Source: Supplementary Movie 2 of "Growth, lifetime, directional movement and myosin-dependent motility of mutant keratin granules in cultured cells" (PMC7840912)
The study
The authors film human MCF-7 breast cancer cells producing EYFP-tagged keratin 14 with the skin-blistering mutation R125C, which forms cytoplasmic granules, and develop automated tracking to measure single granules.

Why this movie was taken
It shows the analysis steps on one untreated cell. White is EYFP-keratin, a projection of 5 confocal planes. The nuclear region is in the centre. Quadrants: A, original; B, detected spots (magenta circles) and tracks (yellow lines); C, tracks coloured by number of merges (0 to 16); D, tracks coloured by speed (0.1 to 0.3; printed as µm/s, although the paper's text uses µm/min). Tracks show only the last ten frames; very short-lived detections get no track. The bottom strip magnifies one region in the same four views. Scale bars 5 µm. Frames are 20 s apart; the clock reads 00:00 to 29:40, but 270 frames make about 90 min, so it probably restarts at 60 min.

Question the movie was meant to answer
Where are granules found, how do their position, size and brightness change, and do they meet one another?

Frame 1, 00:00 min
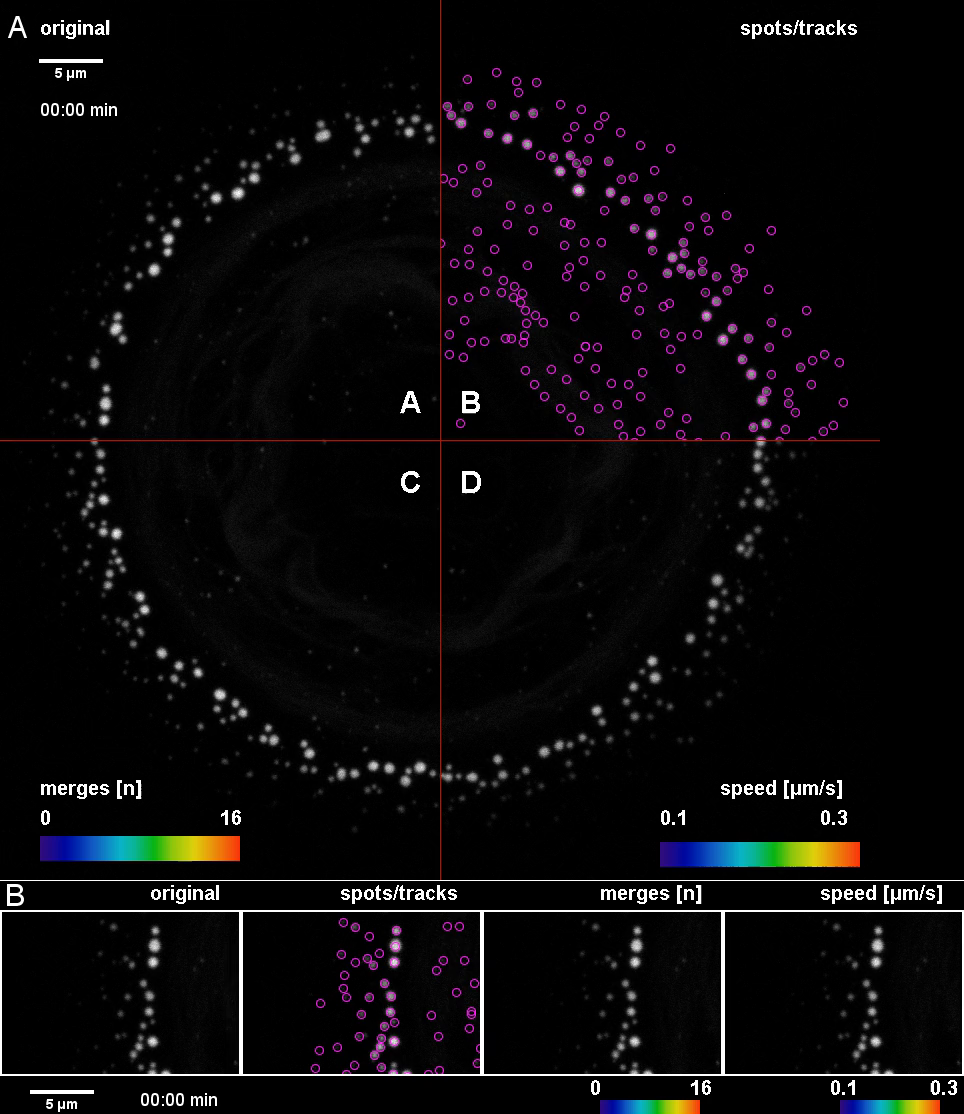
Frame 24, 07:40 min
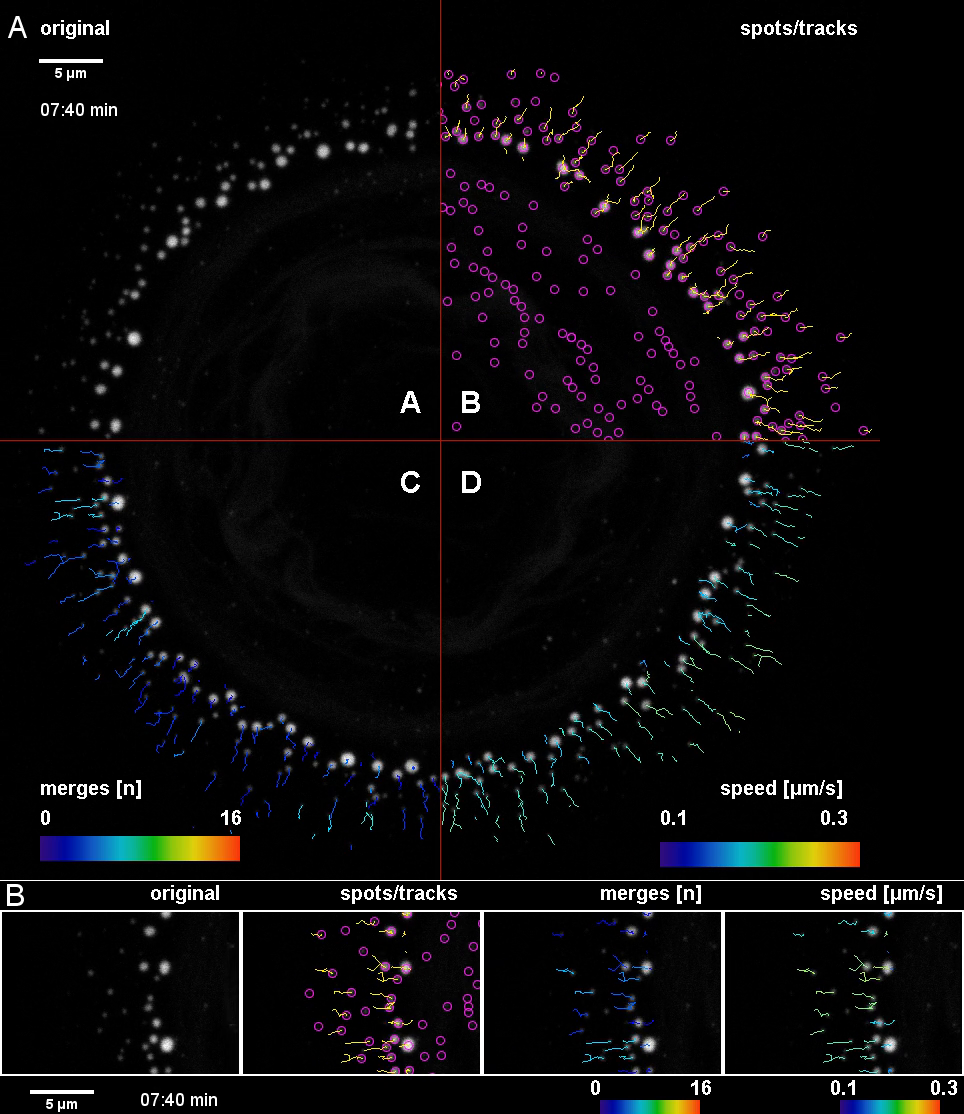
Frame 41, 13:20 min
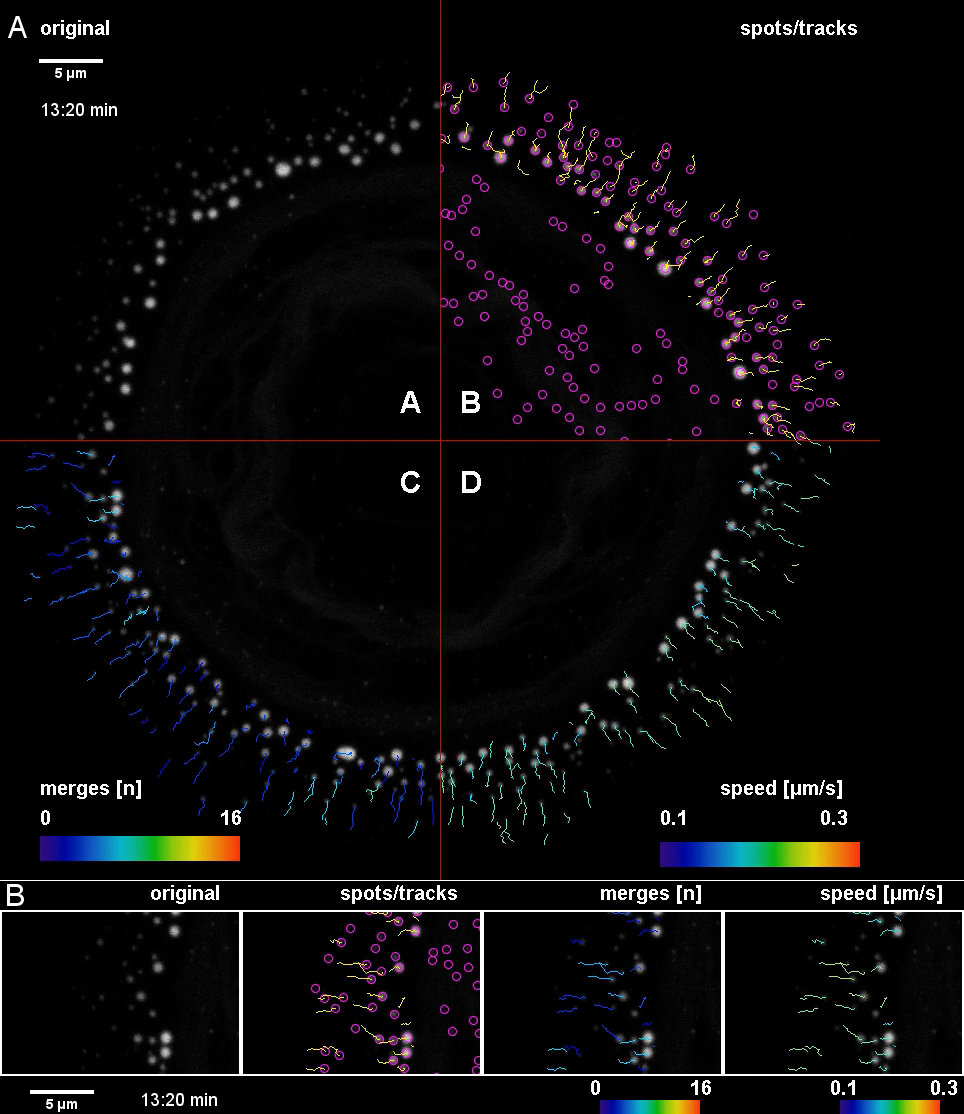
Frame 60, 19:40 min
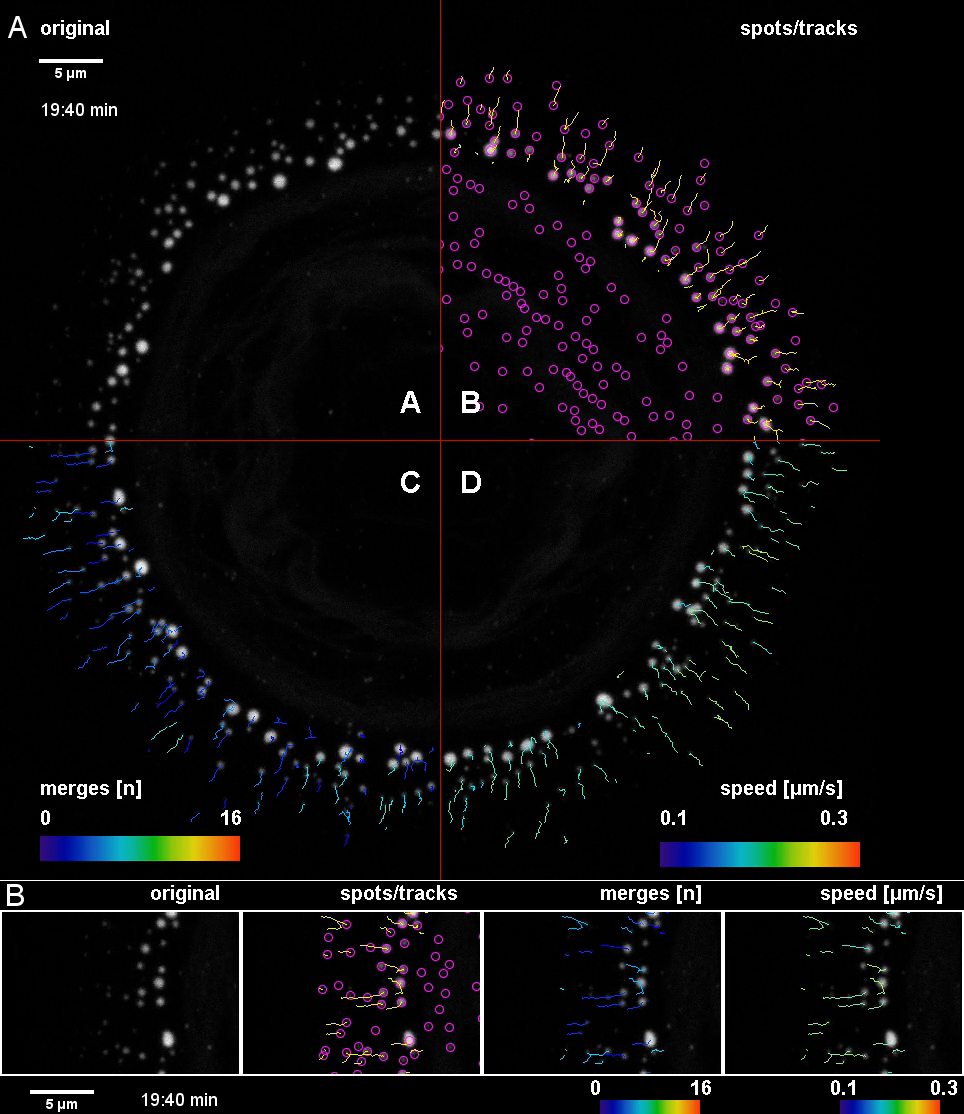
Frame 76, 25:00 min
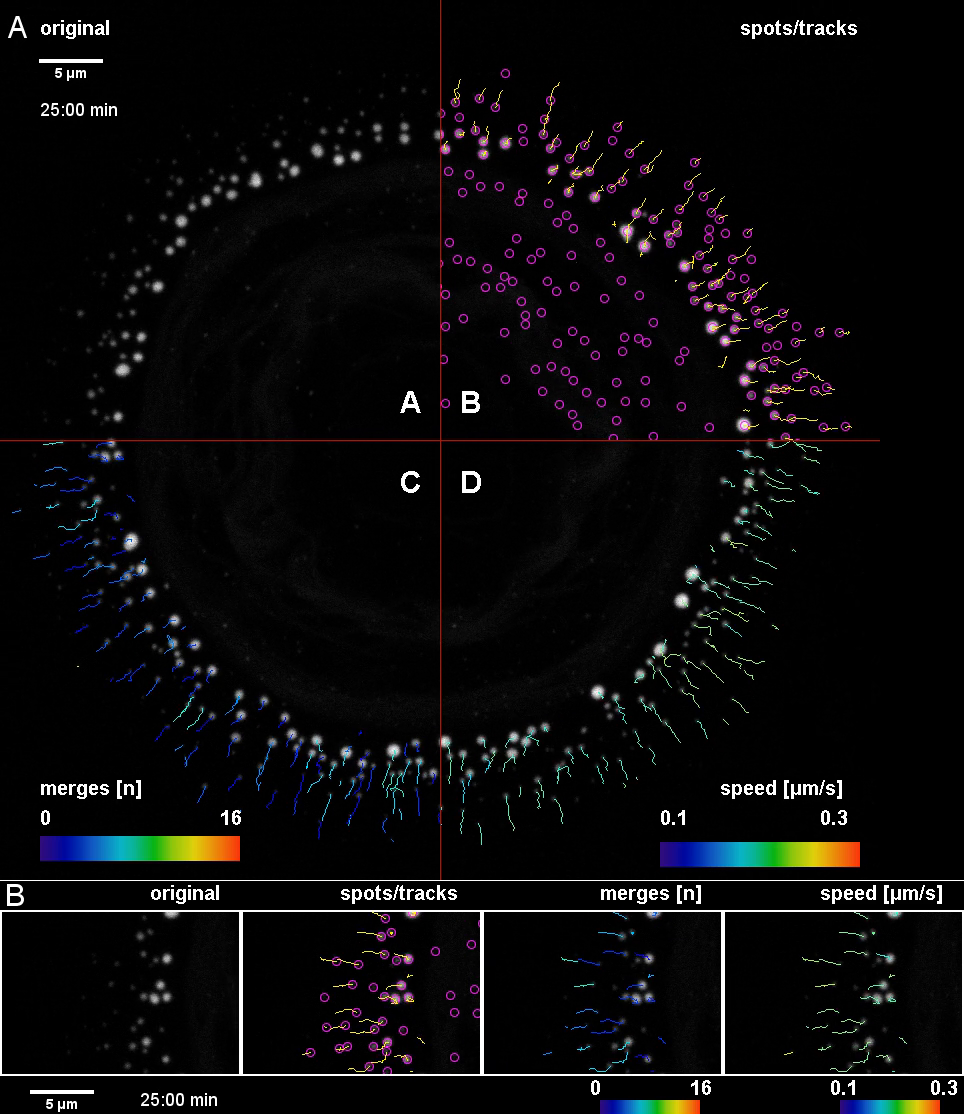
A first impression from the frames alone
Granules are lost at a moving boundary that keeps just outside an inner faint band. Seen: the largest granules always stop just outside a faint inner band. Ring and band shift inward together over 90 min, by about 5-7.5 µm on the magnified flank and bottom but only about 2-3 µm opposite. Bright granules hardly ever appear beyond this line, and those that reach it fade after moving about 0.5-1 µm. Inference: loss seems tied to a cellular boundary rather than to a fixed distance from the nucleus or to granule age alone. It could be the lamella/cell-body border, where actin flow ends, thickness changes or local chemistry (phosphorylation, chaperones) differs. The same line would also result if granules climb out of the five imaged planes where the cell thickens.

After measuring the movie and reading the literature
Keratin granules dissolve at a moving cell boundary
In one filmed cell, clumps of mutant keratin dissolved on reaching a particular line rather than after a set time or distance; the authors already describe this line as the border between the thin cell margin and the thicker cell body, and it is not held at a fixed spacing from the faint keratin band inside it.

Mutant keratin granules form near the cell margin, are carried inward, and vanish. The first reader saw them vanish at a line just outside a faint inner keratin band, saw line and band shift inward together, and inferred that a cellular boundary, not age or nuclear distance, triggers loss. What triggers loss cannot be tested here: the movie shows no height, membrane or actin.

The pixels bear out part of this, in one cell. Of 2315 bright tracked detections 5 lay inside the band edge. Over 165 half-loss events, position scatters 0.55 µm relative to the band and 0.78 µm relative to the drifting nuclear centre. But a band trace borrowed from another side of the cell does nearly as well, 0.64 to 0.66 µm, so much of this is shared inward shift rather than a local tie.

Nor is the spacing kept. Over about 90 min the ring moves in 4.7 µm and the band 2.9 µm, and the gap closes from about 2 µm to nearly zero. In Movie 7 the gap is 5.7 to 12.7 µm, and the ring moves outward in 12 of 12 sectors after blebbistatin while the band hardly moves; this may be passive carriage by the relaxing cortex. A line just outside the band was found in 0 of 2 other cells measured. Against this reading, the band predicts loss better in the main cell than my stand-in for the cell edge.

The boundary idea itself gains support. Among 113 granules born during the movie, loss position does not depend on starting position (slope 0.009, CI -0.05 to 0.07), whereas reshuffled travel distances give slope 1.0 and about four times the scatter; the 56 born in the first 20 min agree. Loss is thus timed by arrival, not age. Fading granules are no blurrier than growing ones of equal brightness (ratio 1.03, CI 0.97 to 1.09, 25 tracks), a test that detects 0.12 µm of simulated blur. This makes escape from the imaged planes less likely without excluding it.

The source paper already states the main point: granules disappear at a distinct transition zone at the border between thin lamellum and thicker cytoplasm, plotted in Fig. 3C and 4D. All eight figures were opened. The nearest other paper opened, PMC4379186, models disassembly confined near the nucleus. I did not find the line's drift, its gap to the band, or position tested against age. Those are refinements from one cell.

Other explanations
(a) The band, or something bound to it, sets the line: about 10%. For: best predictor among those tried (0.55 µm; within-sector r 0.74, 0.67 coefficient with time included). Against: bands from other sectors do nearly as well (0.64-0.66 µm), gap closes to about zero, gaps of about 6-13 µm in Movie 7.
(b) Granules leave the five imaged planes: about 10%. For: partial-depth projection where the cell thickens. Against: fading granules are no blurrier than growing ones of matched brightness: peak/sum ratio 1.03, CI 0.97-1.09, 25 tracks; artificial blur of only 0.12 µm sigma lowers it to 0.82, so the test detects small blur. But a confocal section can lose light without much lateral blur, so full-depth stacks are still needed.
(c) Age clock: about 2%; predicts slope 1, seen 0.009. Size: correlation with gap only -0.26.
(d) Fixed distance from nucleus: about 3%; scatter ratio 1.43 and outward shift in Movie 7.

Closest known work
PMC7840912 (source; opened, read to about 48,000 of 50,882 characters): same cell, same zone, same explanation. Left as new: drift of the line, closing gap to the band, and position-versus-age test, in one cell.
PMC4379186 (opened, passages): nearest other paper; keratin-cycle models favour disassembly confined to the perinuclear region plus active inward transport. Wild-type network and modelling, no single granules and no moving line.
PMC7067805 (opened, passages): inward keratin flow, peripheral assembly and inner disassembly in migrating keratinocytes; filaments, not granules.
PMC2535565 (abstract only): the moving lamellipodium/lamellum actin-flow boundary; a different boundary.
PMC7177522 (abstract only): model of peripheral particles and aggregates in K14 R125P cells.

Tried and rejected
Two polar scripts failed on empty sectors and one on index type. A coarse band edge jumped in four late sectors; a first ridge trace latched on to granules; a check replaced both. In the coarse measure, ring shift followed the inner perinuclear band better than the outer one (r 0.90 vs 0.72), against the outer band being special, but the late trace is poor. Outermost tracked granules as an edge stand-in did worse than the band. A first sharpness test had no calibration and small groups (ratios 0.99, 0.96, 1.03), redone with simulated blur in a check. Searches in checks did not find the 2004 Werner paper, known to me only from memory.

